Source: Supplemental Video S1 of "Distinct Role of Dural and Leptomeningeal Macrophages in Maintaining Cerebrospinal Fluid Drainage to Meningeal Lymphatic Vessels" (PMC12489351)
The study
The authors deplete macrophages in the coverings of the mouse brain, for example with clodronate liposomes injected into the cisterna magna, and examine meningeal lymphatic vessels and CSF drainage.

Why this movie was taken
It is the control, a mouse given PBS liposomes (no clodronate; 25 µl) by the same route 7 days earlier. Under ketamine/xylazine the scalp was removed to expose the skull. Then 5 µl of a tracer mix was injected into the cisterna magna at 1 µl/min. The single greyscale view shows FITC-dextran (2 MDa; brighter means more tracer signal), imaged through the intact skull with a stereomicroscope. Alexa 647-ovalbumin was co-injected but is not the tracer filmed. Imaging lasted 60 min; frame interval not stated. No clock or scale bar is visible in the frames supplied.

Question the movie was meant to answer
Where, when and how strongly does tracer signal appear through the skull after injection in a control-treated mouse?

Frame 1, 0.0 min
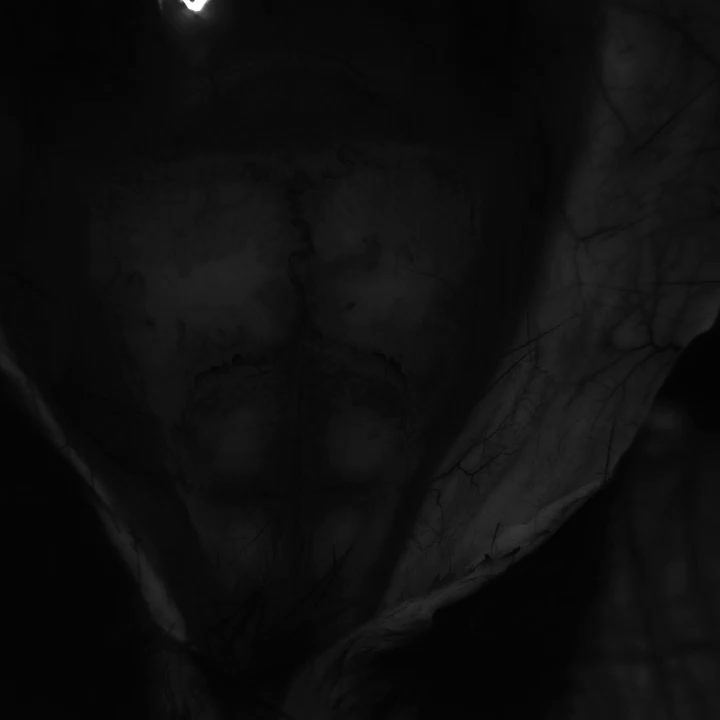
This is the CSF space of an anaesthetised mouse, seen through intact skull. The choroid plexus makes CSF, which leaves the ventricles near the cisterna magna, spreads through the subarachnoid space and along surface arteries, and exits along cranial nerves, notably the olfactory route, and through dural lymphatics. Border macrophages line these spaces and vessels. With PBS liposomes they should still be present, so this animal provides the baseline for depletion. FITC-dextran of 2 MDa should stay largely in CSF and perivascular spaces, because in other work even 500 kDa dextran stayed in the subarachnoid space and around vessels (PMC4593194).

The nose probably points toward the converging skin edges. The wavy sagittal suture separates the parietal bones, the arched coronal suture lies ahead, and the frontal bones cover frontal cortex, with the olfactory bulbs beyond a dark transverse band, probably venous. Blood absorbs light, so skin vessels, and probably the midline sinus, look dark.

Tracer has not visibly entered the cranial CSF yet. The one intense spot lies behind the skull and, if the parietal bones are of typical length, roughly 2.5 mm to one side of the midline. The cisterna magna is a midline space, so the spot is more likely dextran in the needle or leaked onto nearby tissue than the cistern itself. The skull is faint, with no bright perivascular tracks. Its paler patches, like the brighter skin flap, are probably autofluorescence and scattered light, though one frame cannot exclude early tracer.

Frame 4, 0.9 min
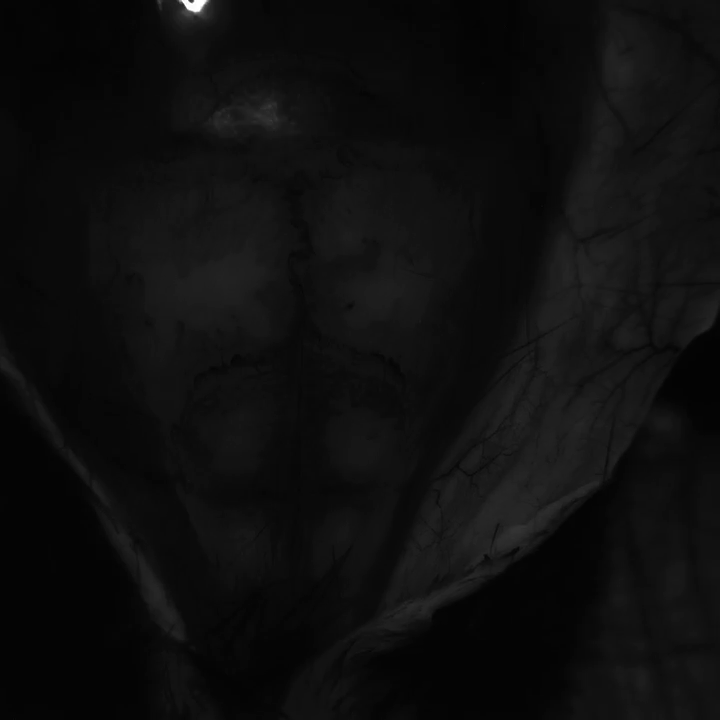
CSF is now carrying dextran forward from the injection site into the space over the back of the brain. By 0.6 min a faint, net-like patch has appeared just behind the parietal bones, beside the midline, probably under the interparietal bone over the cerebellum or at its junction with the midbrain. Diffusion would move a 2 MDa molecule only tens of micrometres in this time, so bulk flow must have carried it, probably driven largely by the infusion, with arterial and respiratory pulsation helping.

The mesh probably reflects tracer filling subarachnoid clefts and spaces around pial vessels, although a leak into tissue outside the skull could look similar. The picture is renewed only about every 0.9 min, so the exact arrival time, and any change between 0.6 and 0.9 min, cannot be judged. The patch's front edge stops at the dark band behind the parietal bones, probably the transverse sinus region. The parietal and frontal areas have not brightened, which supports reading their paler patches as background. Dural lymphatic uptake cannot be judged yet.

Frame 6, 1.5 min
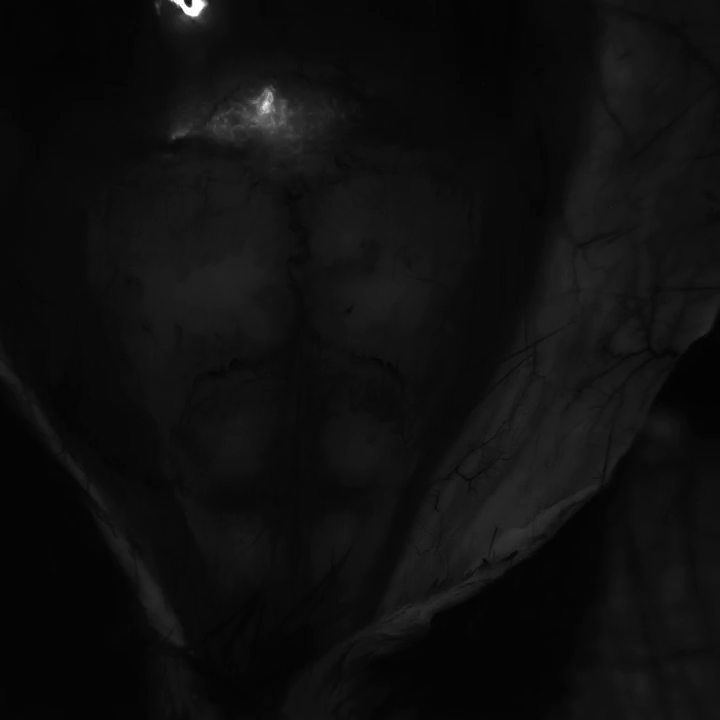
Tracer-laden CSF keeps flowing in and is filling more of the space over the back of the brain. Between the views at 0.6 and 1.5 min the dextran patch becomes much brighter, with an intense focus near the midline and more of the mesh filled. This is probably continuous bulk inflow driven by the infusion. Because the picture is renewed only about every 0.9 min, the apparent jump does not show a sudden pulse of flow. The head and the entry spot also shift by about 0.1 mm, too little to explain signal in new places.

Tracer also appears as a streak to one side, along the rear border of the presumed transverse sinus, probably in the cleft between cerebellum and forebrain. Dural lymphatics run beside this sinus, but one short streak cannot show uptake. A faint midline glow now reaches into the dark band, from either the cistern beneath or scattered light. The parietal and frontal regions remain at background.

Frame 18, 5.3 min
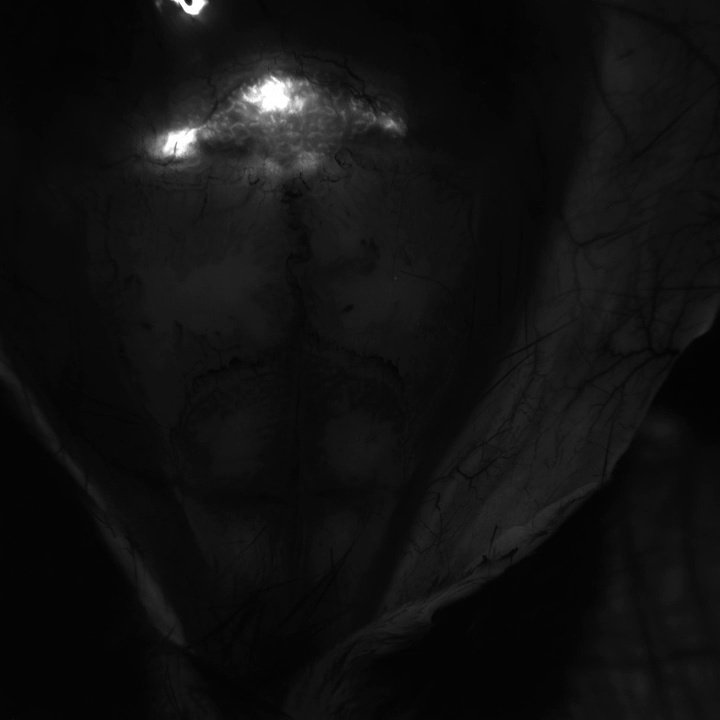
CSF is spreading dextran forward and to both sides over the back of the brain. The rear midline focus brightens steadily from 1.5 min and levels off by about 4.3 min, probably as the infusion ends, although its core is close to saturation. The first lateral streak swells into a second focus over the same minutes. The opposite side follows more slowly, forming a small focus between 4.3 and 5.3 min, so filling is bilateral but uneven, perhaps because the infusion is off-centre or the arachnoid passages resist flow differently. Focus sharpens around 2.5 min, but that cannot explain signal in new places.

Two weaker patches now flank the midline just behind the parietal bones, probably tracer entering the cistern above the midbrain. The lateral foci fit pooling in the cerebellum–forebrain cleft beside the transverse sinuses; lymphatic uptake there is possible, but no vessel-like line leaves them.

The earlier mesh reading needs tempering: its honeycomb may partly be interparietal marrow spaces silhouetted against bright CSF. The parietal and frontal regions, and presumed olfactory bulbs, remain near background, so little tracer has visibly reached the dorsal forebrain.

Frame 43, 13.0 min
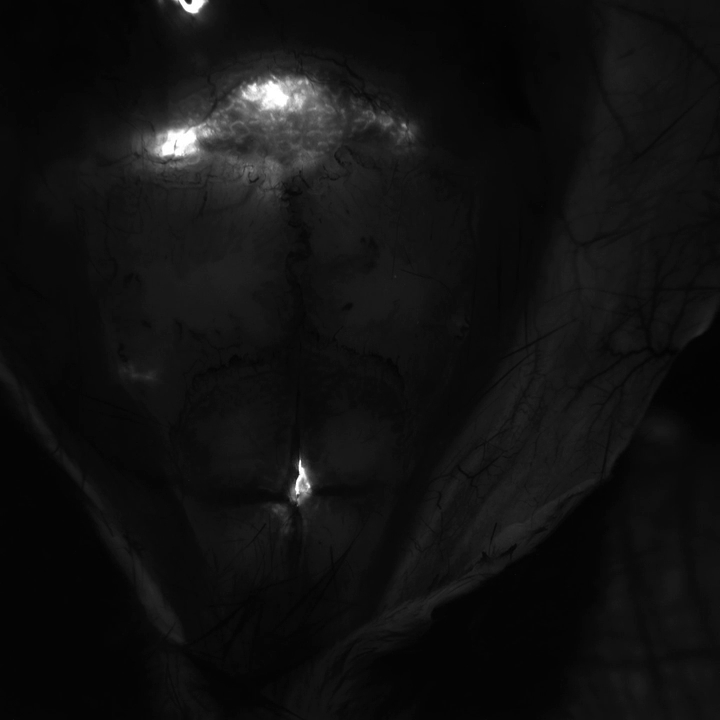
CSF has now carried dextran to the front of the brain, probably along its underside. A spot appears in the midline where the frontal cortex meets the presumed olfactory bulbs, probably in the olfactofrontal cistern, which collects CSF tracer in other mouse work (PMC7706057). It is barely detectable by about 6.5 min, clear by 7.7 min and intense by 9.3 min, then keeps growing, with a point extending back along the midline. From about 10.5 min a weaker patch appears over one bulb.

No front crosses the parietal bones, so tracer probably passed through the basal cisterns and rose along anterior cerebral artery branches between the hemispheres. Pooling around the veins meeting here is also possible, as depth is unresolved. This could supply the olfactory exit route, but outflow is not visible.

Between 10 and 12 min a lateral streak emerges near one end of the coronal suture, probably tracer beside a middle cerebral artery branch, supporting a basal route. A fainter patch at the opposite parietal edge is detectable by 13 min, so both sides are being reached. At the back, the midline focus stops rising at about 8 to 10 min, consistent with infusion having ended, though its timing relative to filming is unstated. The lateral foci still gain, and the smaller one more than doubles, so tracer continues to spread sideways there.

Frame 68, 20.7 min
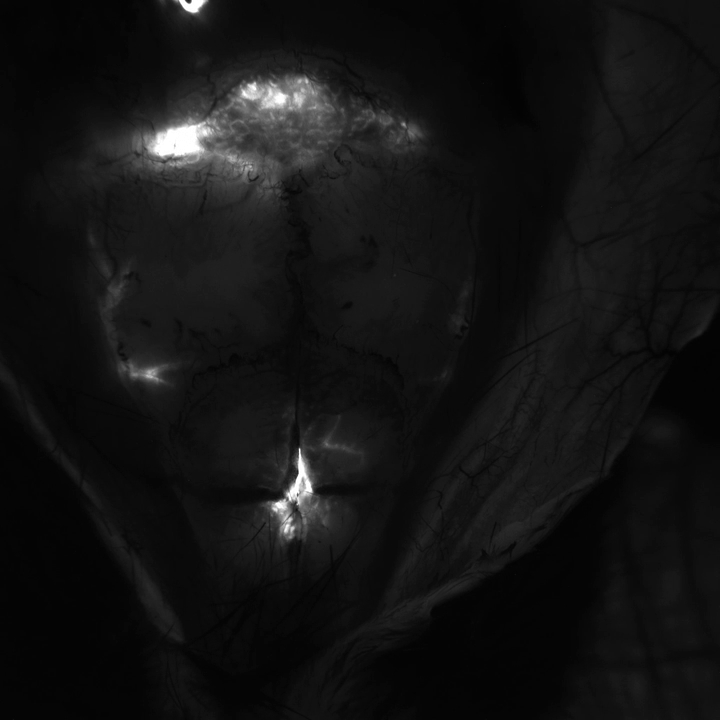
CSF is now carrying dextran up from the base of the brain along the vessels of the forebrain surface. The lateral streak seen earlier brightens steadily and forks toward the midline, as a middle cerebral artery branch would. This strengthens the perivascular reading and the basal route; in other transcranial work on anaesthetised mice, CSF tracer likewise spread along this artery and its branches, and sometimes onto large surface veins (PMC6338719). By about 15.5 min a diffuse band is clear along the same lateral parietal edge, probably tracer around deeper branches or in the lateral subarachnoid space. The patch at the opposite edge fills over the same minutes and lengthens rearward, but stays weaker, so delivery is bilateral and nearly simultaneous yet unequal in amount.

Over one frontal lobe, a branching line is faint at about 16.5 min and distinct by 18.2 min, probably marking an anterior cerebral artery branch, although perivenous tracer is possible. Signal also spreads over both presumed olfactory bulbs, filling the approach to the olfactory exit, but outflow itself is not visible.

At the back, the midline focus has begun to fade and is down by roughly a fifth, while one lateral focus enlarges, suggesting redistribution. Most dorsal cortex stays dark, and lymphatic uptake remains unproven.

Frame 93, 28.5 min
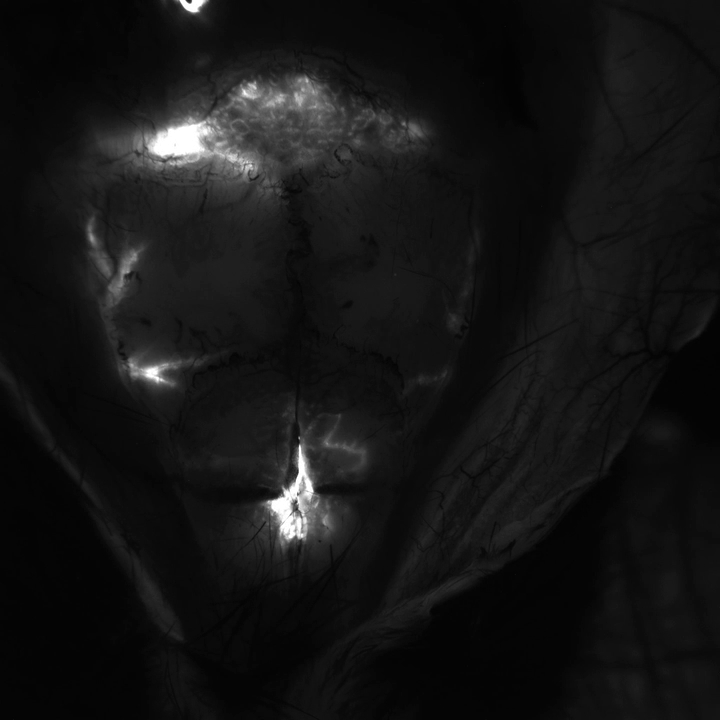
CSF keeps carrying dextran outward along the surface vessels of the forebrain, slowly and steadily. The presumed middle cerebral artery streak brightens, and its upper fork lengthens from the lateral edge toward the midline, near the coronal suture. If the parietal bone is of typical length, the visible front moves about 0.6–0.9 mm in about 8 min. That is too far for diffusion of a 2 MDa molecule, so flow or pulsatile mixing probably carries it, although rising signal can exaggerate front movement.

The diffuse lateral band now resolves into two converging limbs, supporting tracer around branching vessels. On the opposite side a matching coronal branch, just visible before, becomes clear but stays weaker. Over the frontal lobe, the branching line extends and hooks back, while the frontal midline focus fills more of the presumed olfactory approach.

At the back, the midline focus falls to about half its peak while the lateral focus persists, so tracer is leaving or dispersing from one pool but not the other. Most tracer over dorsal cortex remains confined to vessel-like paths; arteries and veins cannot be separated, and lymphatic outflow remains unproven.

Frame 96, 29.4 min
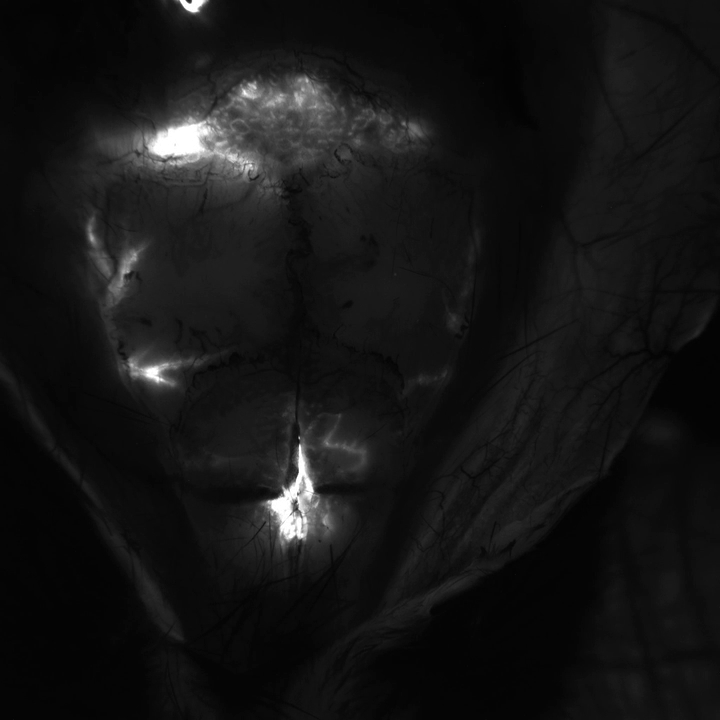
CSF is still feeding the forebrain paths, but opens no new one over this minute. The inner parietal limb and the lower prong of the presumed middle cerebral streak brighten by about a tenth, and the limb's tip and the start of the upper fork gain similarly, while the trunk gains only a few per cent. The skin flap, outside the CSF space, is unchanged, so the gain reports tracer rather than lighting. Delivery therefore still exceeds removal in the branches. The advance is too small to see as movement in one minute, as expected for ordinary CSF flow and vessel pulsation some time after infusion.

At the back, the midline focus continues its slow fade and the lateral focus stays saturated. The frontal branch carries short side spurs in both views, probably tracer around small side vessels. No new vessel-like line leaves the rear foci, so lymphatic outflow remains unproven.

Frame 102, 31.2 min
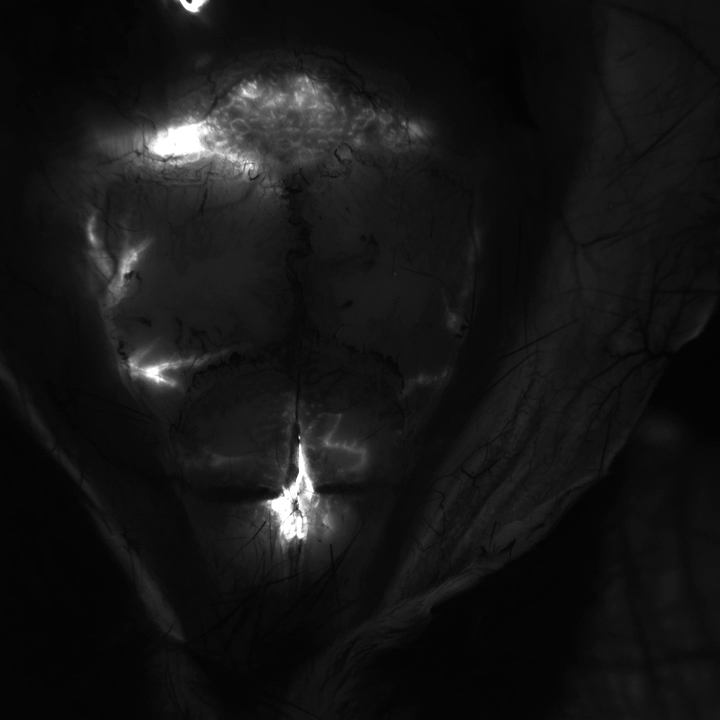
CSF keeps building up dextran along the same vessel-like paths rather than opening a new route, and the far branches gain most. Over these two minutes the inner parietal limb, the lower prong and the start of the upper fork of the presumed middle cerebral streak brighten by roughly 15–20%, while the trunk gains only about 3%. Tracer is thus still being passed outward as the proximal path nears its plateau.

Over the frontal lobe opposite the hooked branch, a faint transverse line also becomes more distinct, probably dextran beside a matching anterior cerebral artery branch, with filling again later and weaker on one side. A faint extra prong at the middle cerebral fork brightens too, perhaps tracer entering the space around a small side branch. The skin flap is equally bright at both ends of the interval, so these gains are not lighting; a brief dimming of the whole view around 30.5 min, flap included, is.

Dorsal parietal cortex remains near background, as expected if this large tracer stays in surface and perivascular spaces. The rear midline focus fades a little more, while the saturated lateral focus cannot report modest change; no lymphatic outflow is visible.

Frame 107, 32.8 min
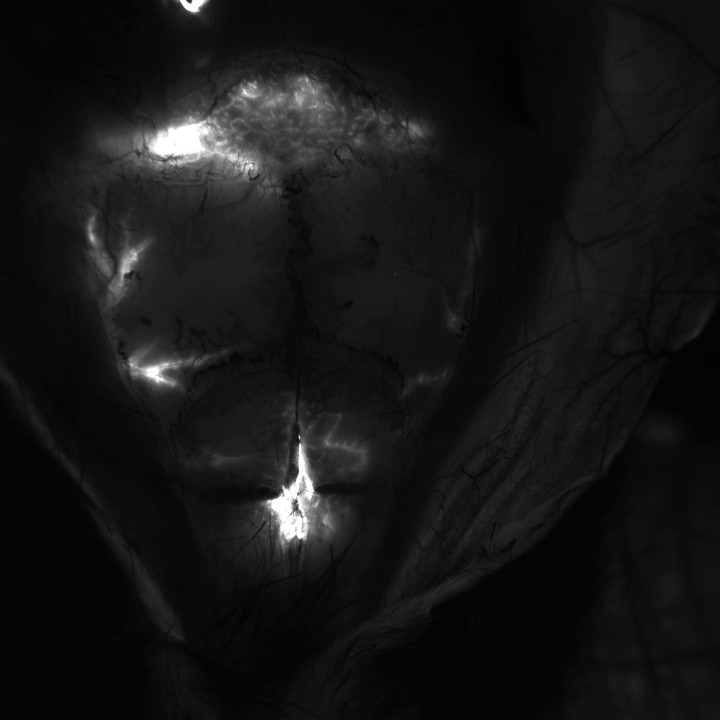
CSF opens no new path for dextran over these 1.6 minutes, but tracer continues to shift outward. The trunk of the presumed middle cerebral branch has stopped brightening, while its lower prong, the inner parietal limb and the transverse frontal line each gain about 5–10%. This is the first sign that supply from the base is levelling off before the branches have finished filling.

The faint extra prong at the middle cerebral fork and the transverse line over the frontal lobe both persist, which makes a momentary focus change a less likely explanation and supports tracer in real side paths, probably perivascular. A thin spur on the inner parietal limb is also slightly clearer.

The rear focus beside the presumed transverse sinus stays saturated, which could hide modest gain or loss, while the rear midline focus, no longer saturated, fades slightly. Dilution, onward flow and clearance cannot be separated there, and no lymphatic outflow line is visible.

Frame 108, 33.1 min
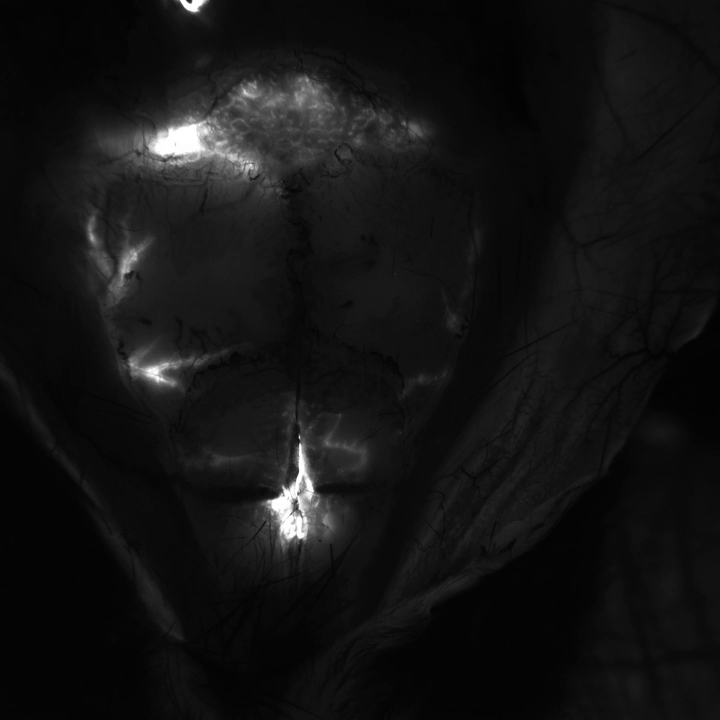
CSF carries no dextran into new territory between these two successive views. The forked middle cerebral path, the converging limbs at the parietal edge, the frontal branches and the frontal midline focus before the presumed olfactory bulbs all keep the same reach, as expected when visible advances take minutes.

The whole view dims by about a tenth, including the parietal bone and the skin flap, which lies outside the CSF space. The slight shrinkage of the rear focus beside the presumed transverse sinus is therefore a change in illumination, not tracer clearance. No vessel-like line leaves the rear focus, so lymphatic outflow is still not shown.

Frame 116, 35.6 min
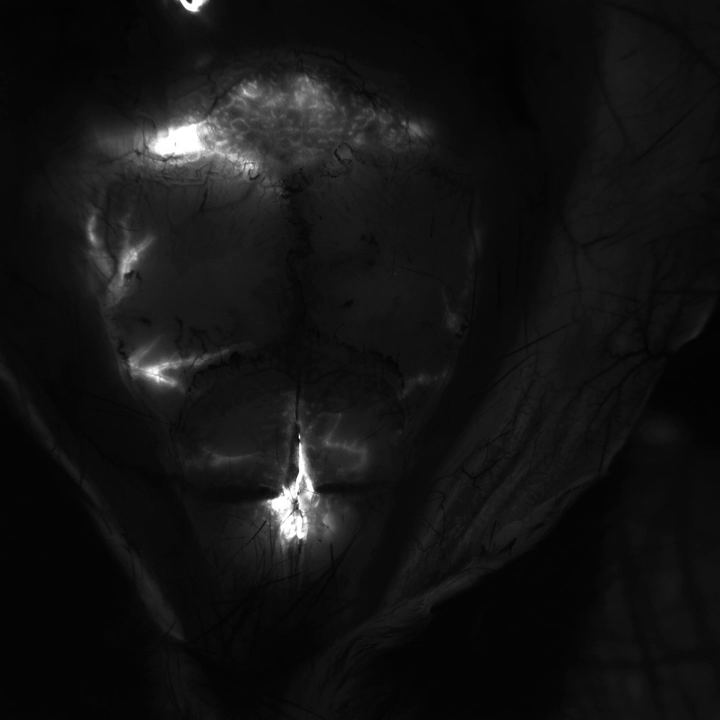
CSF is still creeping along the forebrain surface, with dextran building up in distal paths and opening no new ones. Under the lower but now steady illumination, the faint part of the upper fork near the coronal suture, the tip and spur of the inner parietal limb, and the transverse frontal line all brighten by about 10–15%. The upper fork's visible tip also reaches slightly farther toward the midline. The gain is gradual, as expected for slow perivascular flow or pulsatile mixing, but tracer already present at the tip may simply have risen above the detection limit.

The trunk near the lateral edge is flat or slightly lower and the hooked frontal branch weakens a little, so proximal paths are no longer gaining while distal ones are. The opposite coronal branch stays weaker and shorter, so the sides remain uneven. The rear lateral focus keeps its size, although saturation could hide a modest loss, and the rear midline focus fades further. Dorsal parietal cortex stays near background, and no lymphatic outflow line appears.

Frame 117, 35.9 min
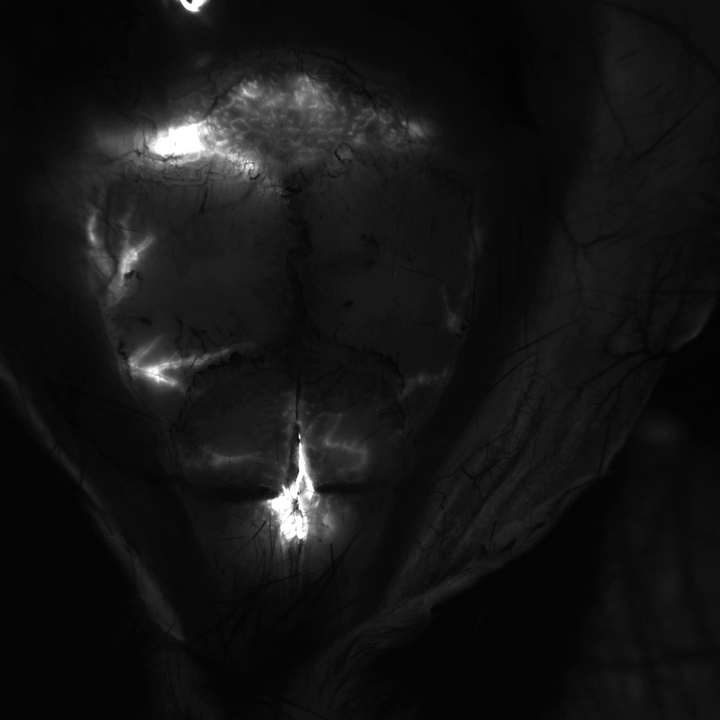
CSF carries no dextran into visibly new territory between these two successive views. The whole view brightens by about 6%, skin flap included, as the earlier illumination loss largely reverses, so most of the apparent gain in tracer is lighting.

Beyond that shared rise, the faint part of the upper fork near the coronal suture, the tip of the inner parietal limb and the transverse frontal line gain roughly another 5–10%, whereas the trunk and hooked frontal branch do not. Tracer is therefore still being passed into distal paths, by slow perivascular flow or pulsatile mixing. The rear focus beside the presumed transverse sinus stays saturated, so clearance there cannot be separated from balanced supply and removal, and no lymphatic outflow line is visible.

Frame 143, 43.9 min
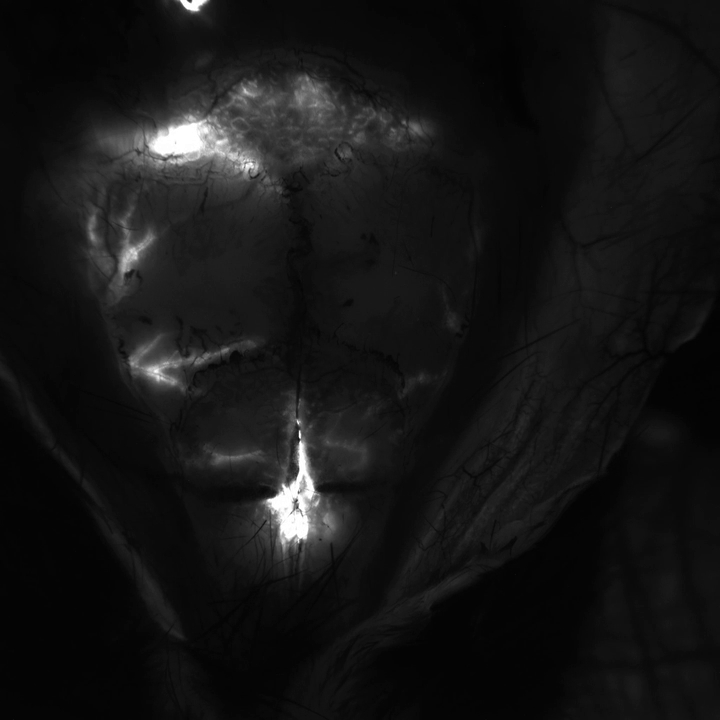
CSF is now redistributing dextran along the forebrain vessels, so some paths keep filling while others empty. Around the presumed middle cerebral branch, the upper fork creeps farther toward the midline beside the coronal suture and its side prong becomes more distinct, while the trunk near the lateral edge dims by about 15%. The parietal limbs show the same pattern: both peak near 40 min and then weaken at their base, as a spur of the inner limb sharpens and lengthens toward the rear. Declining supply from the base, with tracer still carried into distal branches, would explain this.

The frontal sides diverge. The hooked branch fades gradually, while the opposite transverse line, which filled later, brightens and lengthens. A general lighting change or bleaching would not produce opposite trends, so tracer has probably left the hooked path by onward flow, dilution or movement deeper, though local focus could contribute.

Along the midline, a small bead behind the frontal focus becomes distinct by about 40 min, so tracer is also moving back between the hemispheres or beside the superior sagittal sinus. The rear lateral and frontal foci remain saturated, but the rear midline focus keeps fading. No lymphatic outflow line is visible, so local loss does not show drainage from the skull.

